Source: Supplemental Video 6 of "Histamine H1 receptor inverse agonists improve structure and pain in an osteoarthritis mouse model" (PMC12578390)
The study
The authors test cyproheptadine, a clinically used antihistamine that binds the histamine H1 receptor, in human joint cells and in a mouse model of osteoarthritis, and examine its effects on cell signalling, including calcium handling between the endoplasmic reticulum (ER) and cytoplasm.

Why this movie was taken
It is one of a set of live calcium recordings in cultured TC28 chondrocytes. These cells were pretreated with cyproheptadine (30 µM) for 1 hour and then given thapsigargin (1 µM), which blocks SERCA, the pump that moves calcium from the cytoplasm into the ER. A companion movie shows cells pretreated with DMSO instead. Green fluorescence reports intracellular calcium level; the indicator is not named in the text available. Single panel, one field of many cells. Playback is 50x real speed; the frame interval, scale and exact moment of thapsigargin addition are not given, and no clock or scale bar is visible in the first and last frames.

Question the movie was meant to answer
Does the green calcium signal change in cyproheptadine-pretreated cells given thapsigargin, and if so when, in which cells and by how much?

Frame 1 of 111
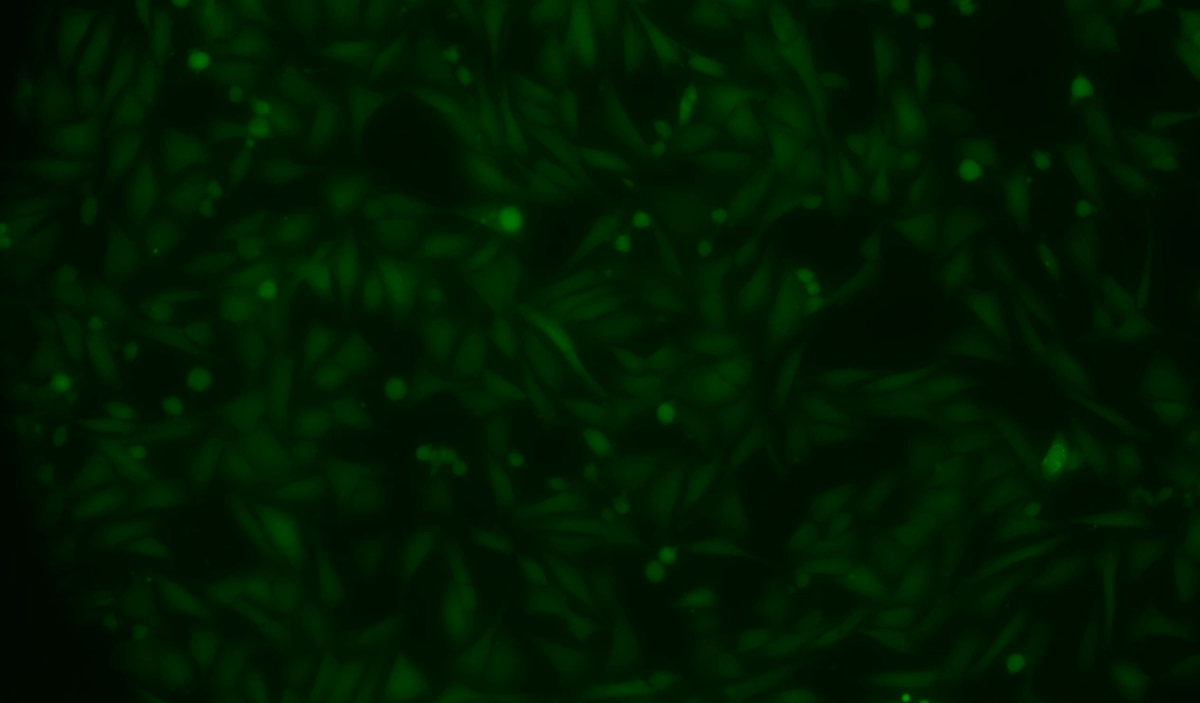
These TC28 chondrocytes, a human cartilage cell line, hold cytoplasmic calcium very low by pumping it out across the plasma membrane and, through SERCA, into the ER. The ER also leaks calcium continuously, so its store survives only while SERCA keeps refilling it. Thapsigargin stops the pump and exposes that leak: in many cell types cytoplasmic calcium climbs over tens of seconds to minutes, and the emptied ER then opens store-operated channels if calcium is present outside. The size of the rise therefore reports how much calcium the ER held, how fast it leaks, and how well entry and extrusion work. Cyproheptadine blocks H1, a receptor that normally acts through Gq and IP3 to release ER calcium, so an hour of pretreatment could have altered the store or its leak.

At this moment most cells look to be at rest: the spread, spindle-shaped and polygonal cells share a dim, fairly even calcium signal, with no group of neighbours standing out as responding. Scattered rounded cells are brighter, perhaps because they are stressed or loosely attached with raised calcium, though a rounded cell also packs more indicator into the light path. One frame cannot show whether thapsigargin has already arrived, so this serves as a provisional baseline.

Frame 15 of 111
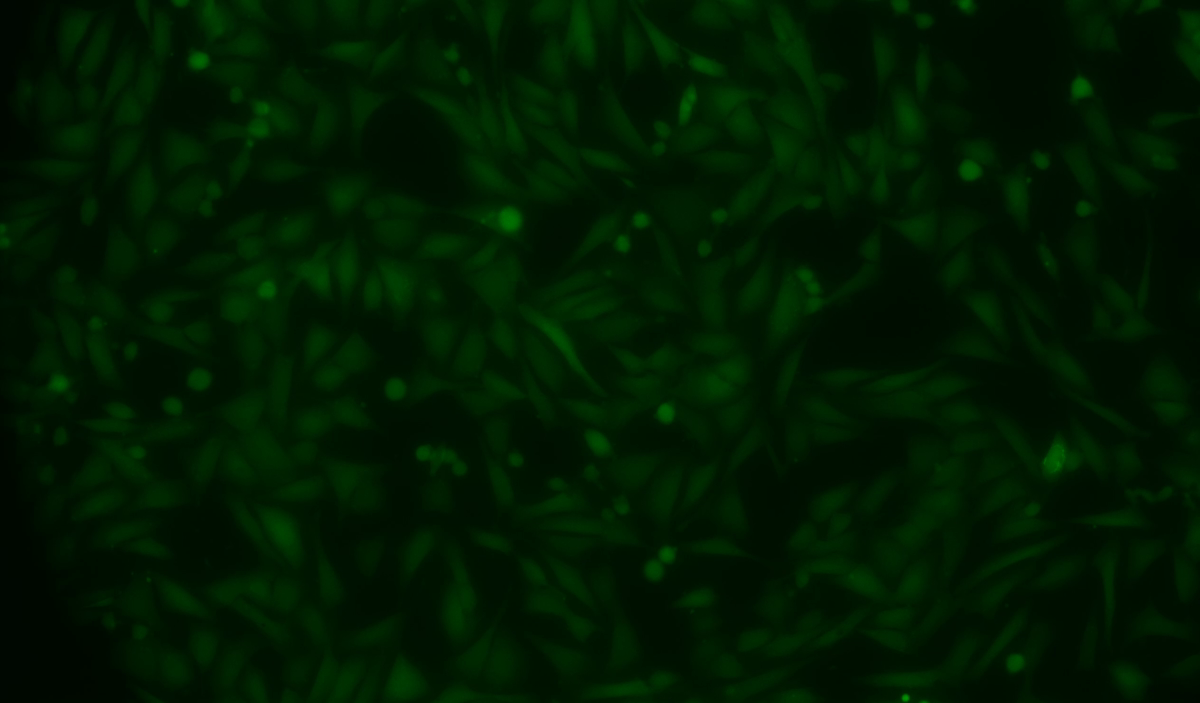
The chondrocytes hold their cytoplasmic calcium near rest through this interval. No cell flashes and no pulse passes between neighbours. The signal creeps up by about 5% across spread cells, slowing by frame 13 and then levelling off. The same early creep appears in all the companion recordings, including vehicle alone, so it probably comes from the indicator or the light rather than from calcium release. Frames 13 to 15 therefore make the better baseline for any later rise.

The rounded cells also hold their brightness. That argues against brief calcium transients in them, and fits either their greater thickness or a lasting calcium elevation.

Thapsigargin may have arrived just now. In the companion histamine recording, cells fire at frame 13, so if the series shares one protocol the drug goes in shortly before that. If it has arrived, ER leak is so far either too slow to register or matched by extrusion across the plasma membrane. This short lag is not yet evidence of a cyproheptadine effect.

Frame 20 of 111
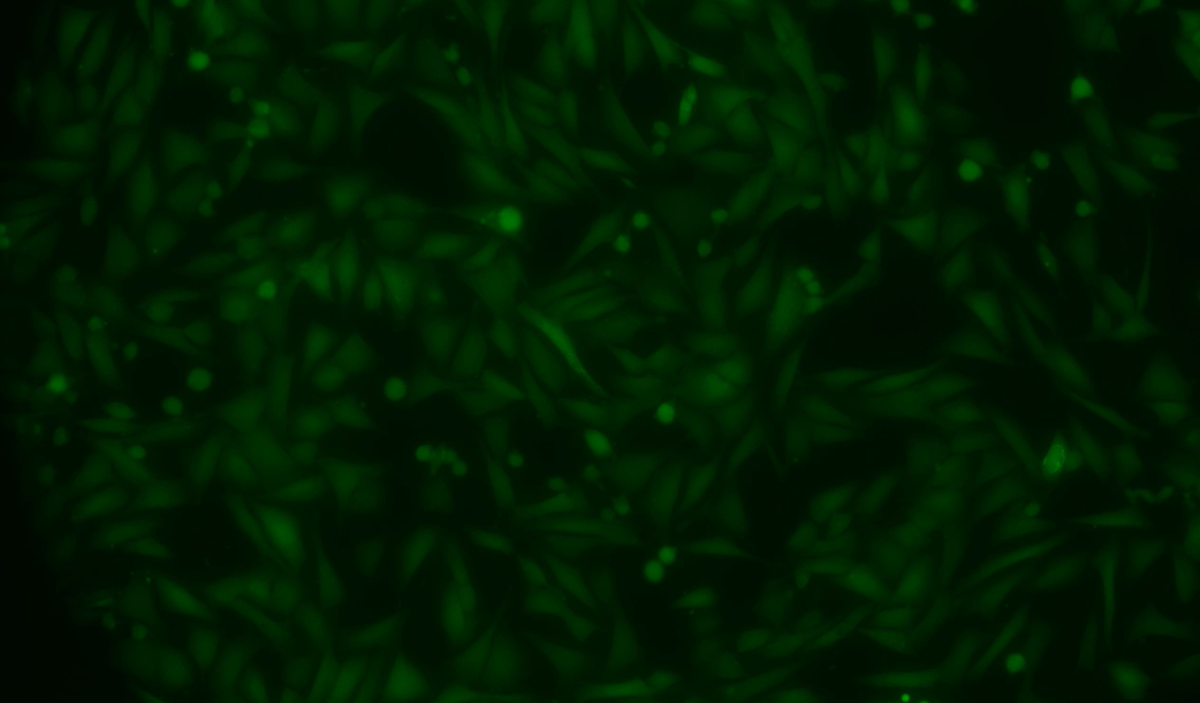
The chondrocytes begin to raise their cytoplasmic calcium. After a level start, most cells leave baseline between frames 18 and 20, and by frame 20 the typical spread cell is roughly 6 to 9% brighter than at frame 15. More than four cells in five are rising. Cells around the cell-free gap lead, some already about 20% up, while many toward the dark margin of the field have barely moved. Several rounded cells rise too, including the small cluster beside the gap.

The rise is a ramp rather than a spike, it starts in cells across the sheet within a few frames, and no wavefront passes between neighbours. That is what one would expect if thapsigargin reached all the cells and stopped SERCA: each cell's own ER leak is no longer recaptured, and calcium enters the cytoplasm faster than the plasma membrane can remove it. The moment of addition is not marked, so this link is an inference, but the flat frames just before make a slow illumination drift unlikely.

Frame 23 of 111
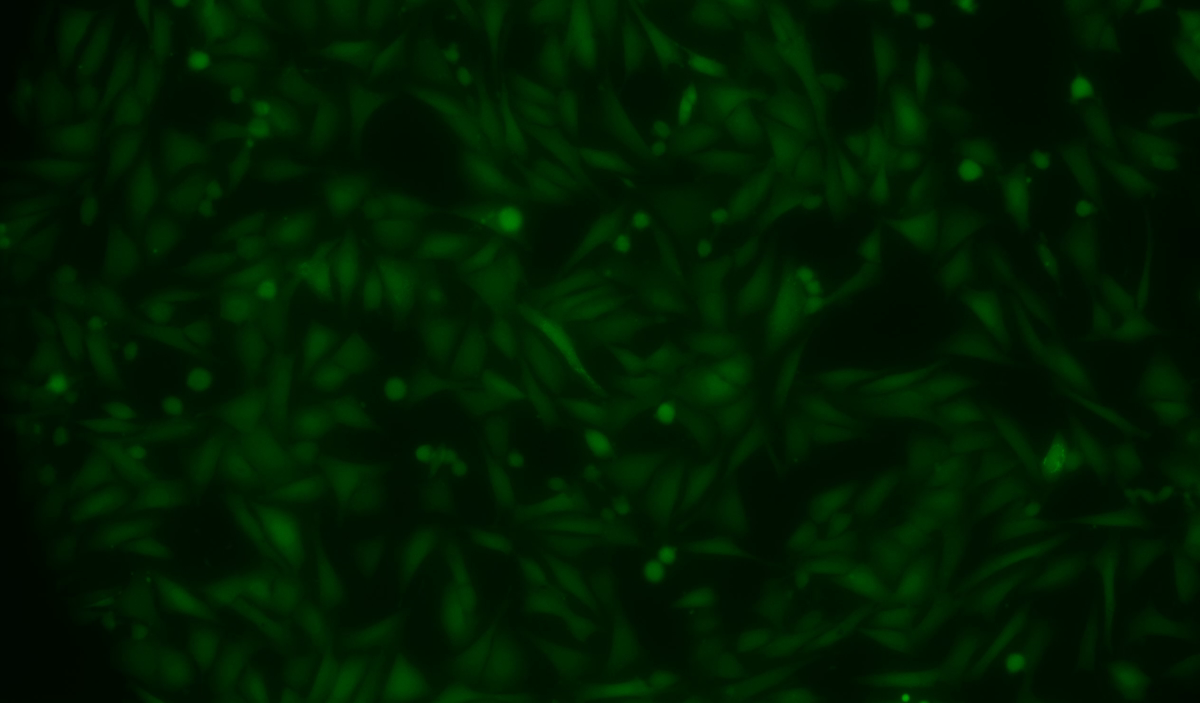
The chondrocytes are now in the steepest part of their calcium rise. In three frames the typical spread cell gains about as much as in the previous five, reaching roughly 13 to 18% above baseline, and nearly nine in ten cells are still climbing. Cells bordering the cell-free gap are the strongest, some more than 40% up, while the weakest tenth, mostly toward the dark margin of the field, have hardly changed. The rounded cluster beside the gap rises with its neighbours, so its brightness is not just thickness.

The cells keep their outlines and contacts, with no contraction or rounding up, so concentration of indicator by shrinkage does not explain the gain. Calcium is entering the cytoplasm faster than it is removed, by ER leak and perhaps already by store-operated entry, which this signal cannot tell apart. The spread in size suggests that stores, leak rates or extrusion differ between cells.

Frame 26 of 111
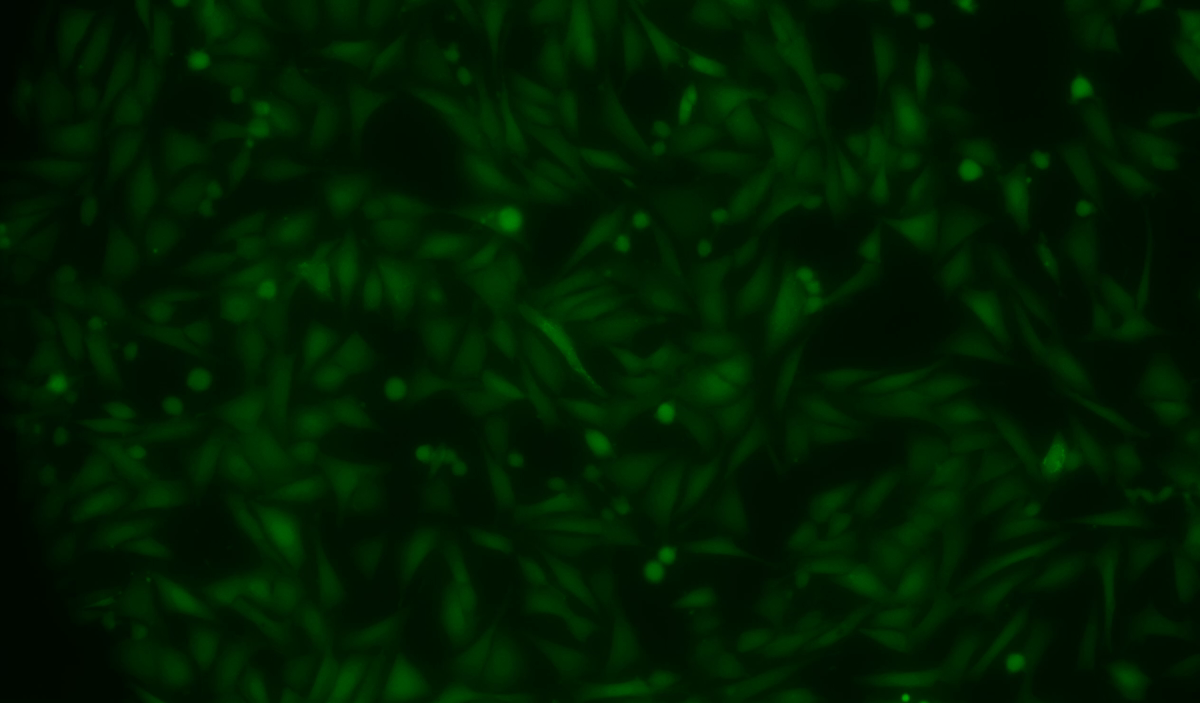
The chondrocytes keep raising their cytoplasmic calcium at nearly the same pace. The typical spread cell now stands roughly 20 to 27% above baseline, and about nine in ten are still climbing. The response is broad but unequal: the strongest tenth are up by almost half, with cells bordering the gap among them, and the weakest tenth have scarcely moved. The small cluster of rounded cells beside the gap is also brighter.

Cells differ much more in how far they rise than in when they start, since most began within about two frames of one another. That fits a common trigger, probably thapsigargin reaching the whole sheet, acting on cells with different amounts of stored calcium or different powers of extrusion. Nothing travels from cell to cell, so there is no sign that neighbours recruit one another through gap junctions or released ATP.

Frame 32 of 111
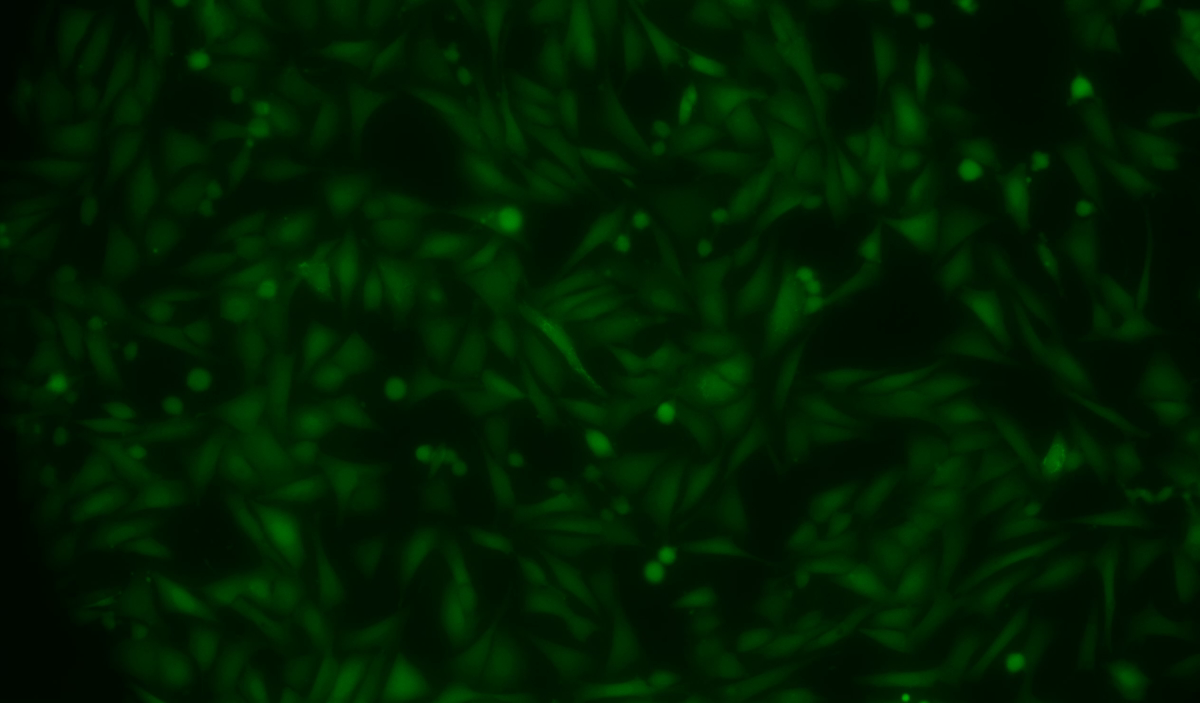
The chondrocytes continue to gain cytoplasmic calcium, but more slowly. The typical spread cell reaches roughly 25 to 35% above baseline, and most of this interval's gain comes in its first half. The strongest tenth are about 60% up. The rounded cells vary: the cluster beside the gap has risen by about half, while several elsewhere stay nearly flat.

A slowing ramp suggests that removal is catching up. As cytoplasmic calcium rises, plasma membrane pumps work faster, and the ER drives out less calcium as it empties. Store-operated entry, if calcium is present outside, would oppose this slowing.

One cell in the crowded patch beside the gap also changes texture. From about frame 29, fine bright spots appear around the edge of its bright centre while its overall signal is still rising. They may be organelles taking up calcium or indicator, or folds in the cell surface; intensity alone cannot separate these. Its neighbours stay smooth.

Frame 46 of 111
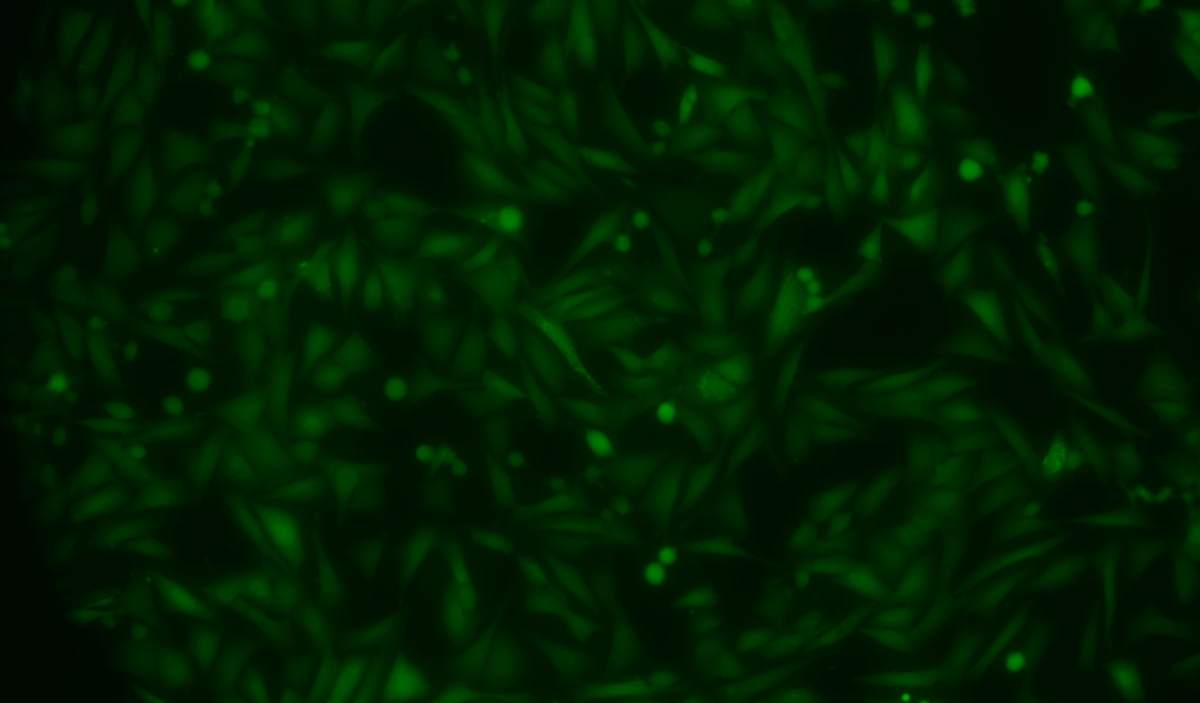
The chondrocytes reach the top of their calcium rise. The typical spread cell peaks near frames 36 to 40 at roughly a quarter to a third above baseline, then eases slightly by frame 46. About as many cells gain as lose over the interval, so this is a plateau on which entry and removal nearly balance. Cells vary widely: about one in three exceeds 1.5 times its baseline, while those toward the dark margin of the field rise little.

At an assumed 10 to 30 frames per second, the climb from first rise to peak takes roughly half a minute to a minute and a half, a pace that suits passive ER leak better than a burst of IP3-driven release.

The grainy cell beside the gap holds about 70% above baseline as its spots become sharper. Its calcium rises with its neighbours' and is not a private event, although the speckling is. A few other cells, some around the gap, keep climbing after the rest have levelled off.

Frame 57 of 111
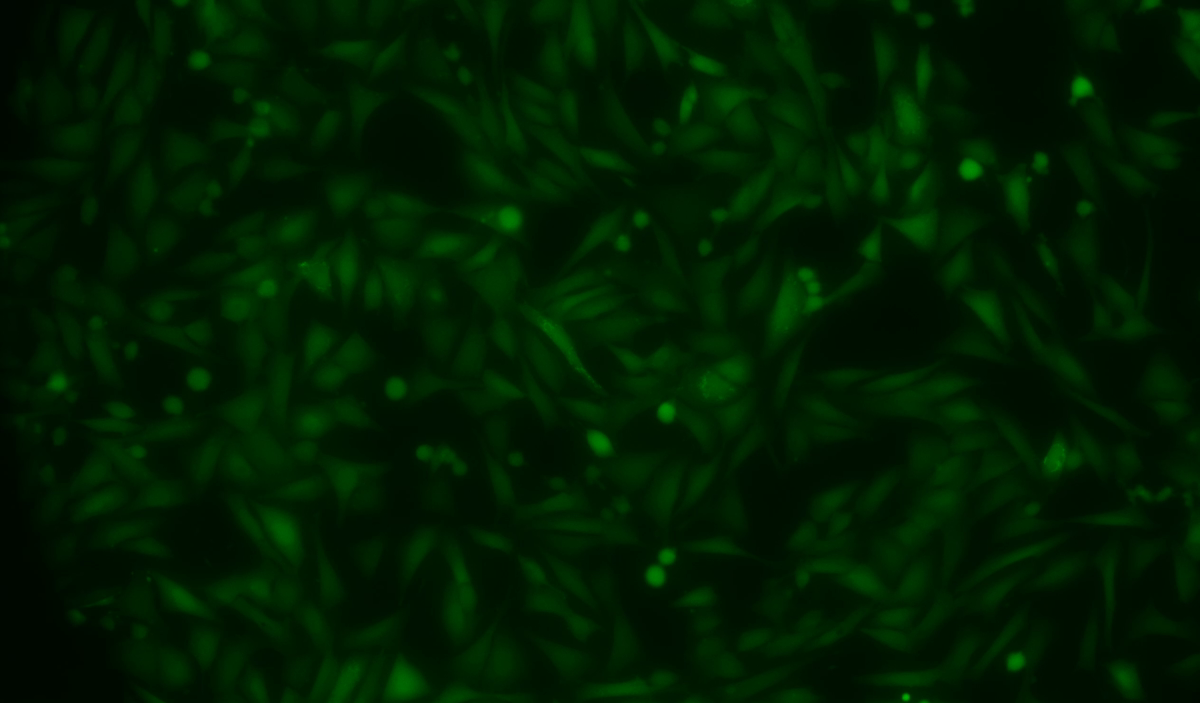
The chondrocytes begin to bring their cytoplasmic calcium down. The typical spread cell falls from roughly 25 to 35% above baseline to 20 to 25%, and about four in five are clearly dropping. The vehicle-only companion dims by only a few percent over the same frames, so most of this fall probably reflects calcium being cleared rather than bleaching.

If SERCA is blocked, the calcium cannot return to the ER in any quantity. The likely route is out across the plasma membrane, by the calcium pump and sodium-calcium exchange, with some perhaps into mitochondria, while the draining store supplies less.

A few cells go the other way. A lone rounded cell beyond the gap keeps brightening, and a bright spread cell in another crowded patch gains signal while fine spots appear in it from about frame 50. The first grainy cell stays well above its baseline and its spots persist. These cells may have longer-lasting entry or weaker extrusion.

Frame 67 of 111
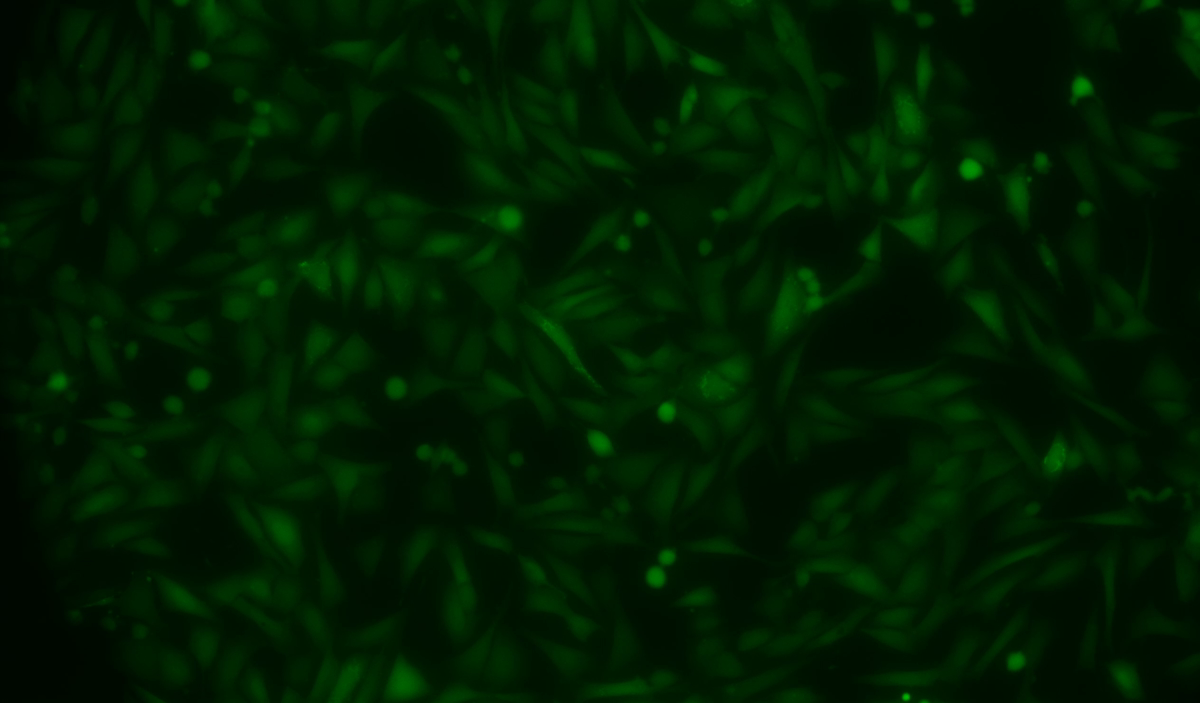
The chondrocytes go on clearing calcium from the cytoplasm. The typical spread cell drops to about 15% above baseline, roughly half of its peak gain, and nearly nine in ten are falling. The decline is smooth and shared, with no second release and no wave, so removal now outpaces leak and entry across most of the sheet. It is also larger than the slight loss in the vehicle-only companion.

A minority hold out. The lone rounded cell beyond the gap brightens further, and several spread cells around the gap stay near their maximum. The second grainy cell, whose spots were already present, becomes more speckled at a high, steady signal. Because such cells sit among others that are recovering, their difference probably lies in their own entry, extrusion or health rather than in drug exposure.

The speckles could be organelles holding calcium or indicator, or surface blebs. Their timing, after the cell has been elevated for many frames, fits a consequence of the calcium load, but this movie cannot prove it.

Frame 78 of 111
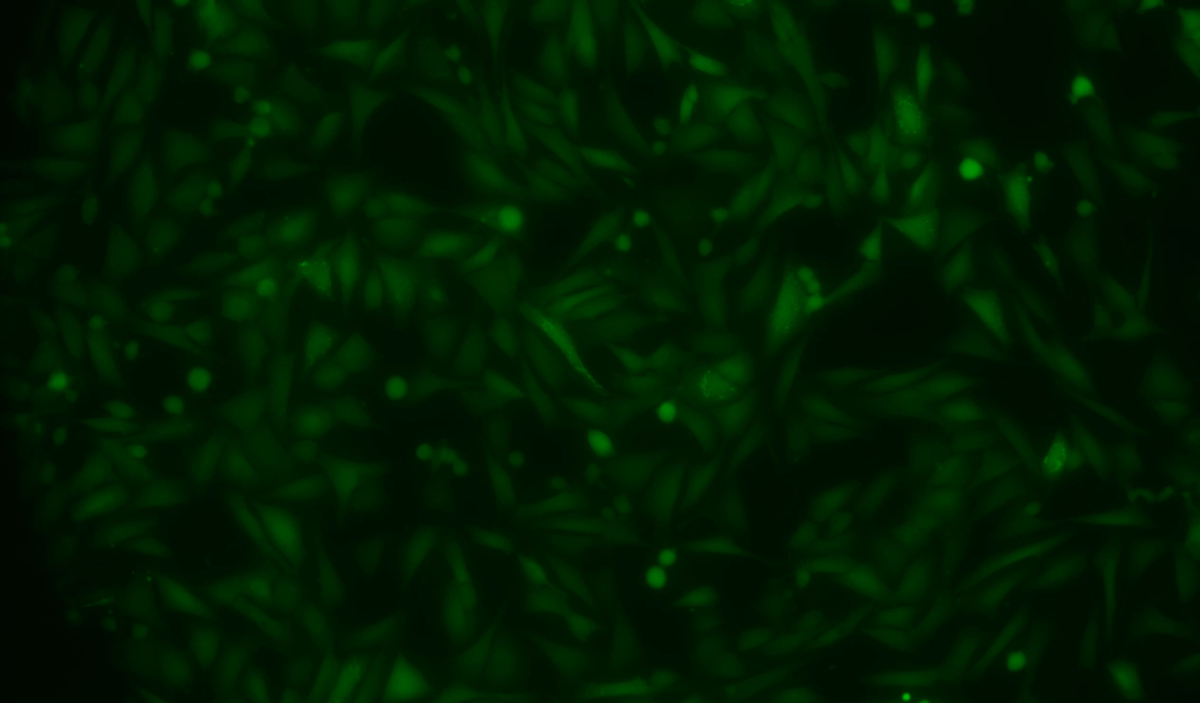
The chondrocytes are close to recovering their resting calcium signal. The typical spread cell falls from about 15% to roughly 5 to 10% above baseline, and almost nine in ten are still dropping. The vehicle-only companion loses about four percentage points over these frames, so fading accounts for part of this fall, but calcium clearance probably accounts for the rest.

With SERCA presumably still blocked, recovery implies that the ER leak has dwindled as the store emptied, and that any store-operated entry is small enough for the plasma membrane to handle. A strong sustained entry would have held the sheet on a plateau.

About a quarter of cells remain at least 20% above baseline. The second grainy cell holds its high signal and its spots sharpen slightly, and the spread cell at the edge of the gap hardly falls. These look like lasting elevations in single cells, since the cells around them continue down.

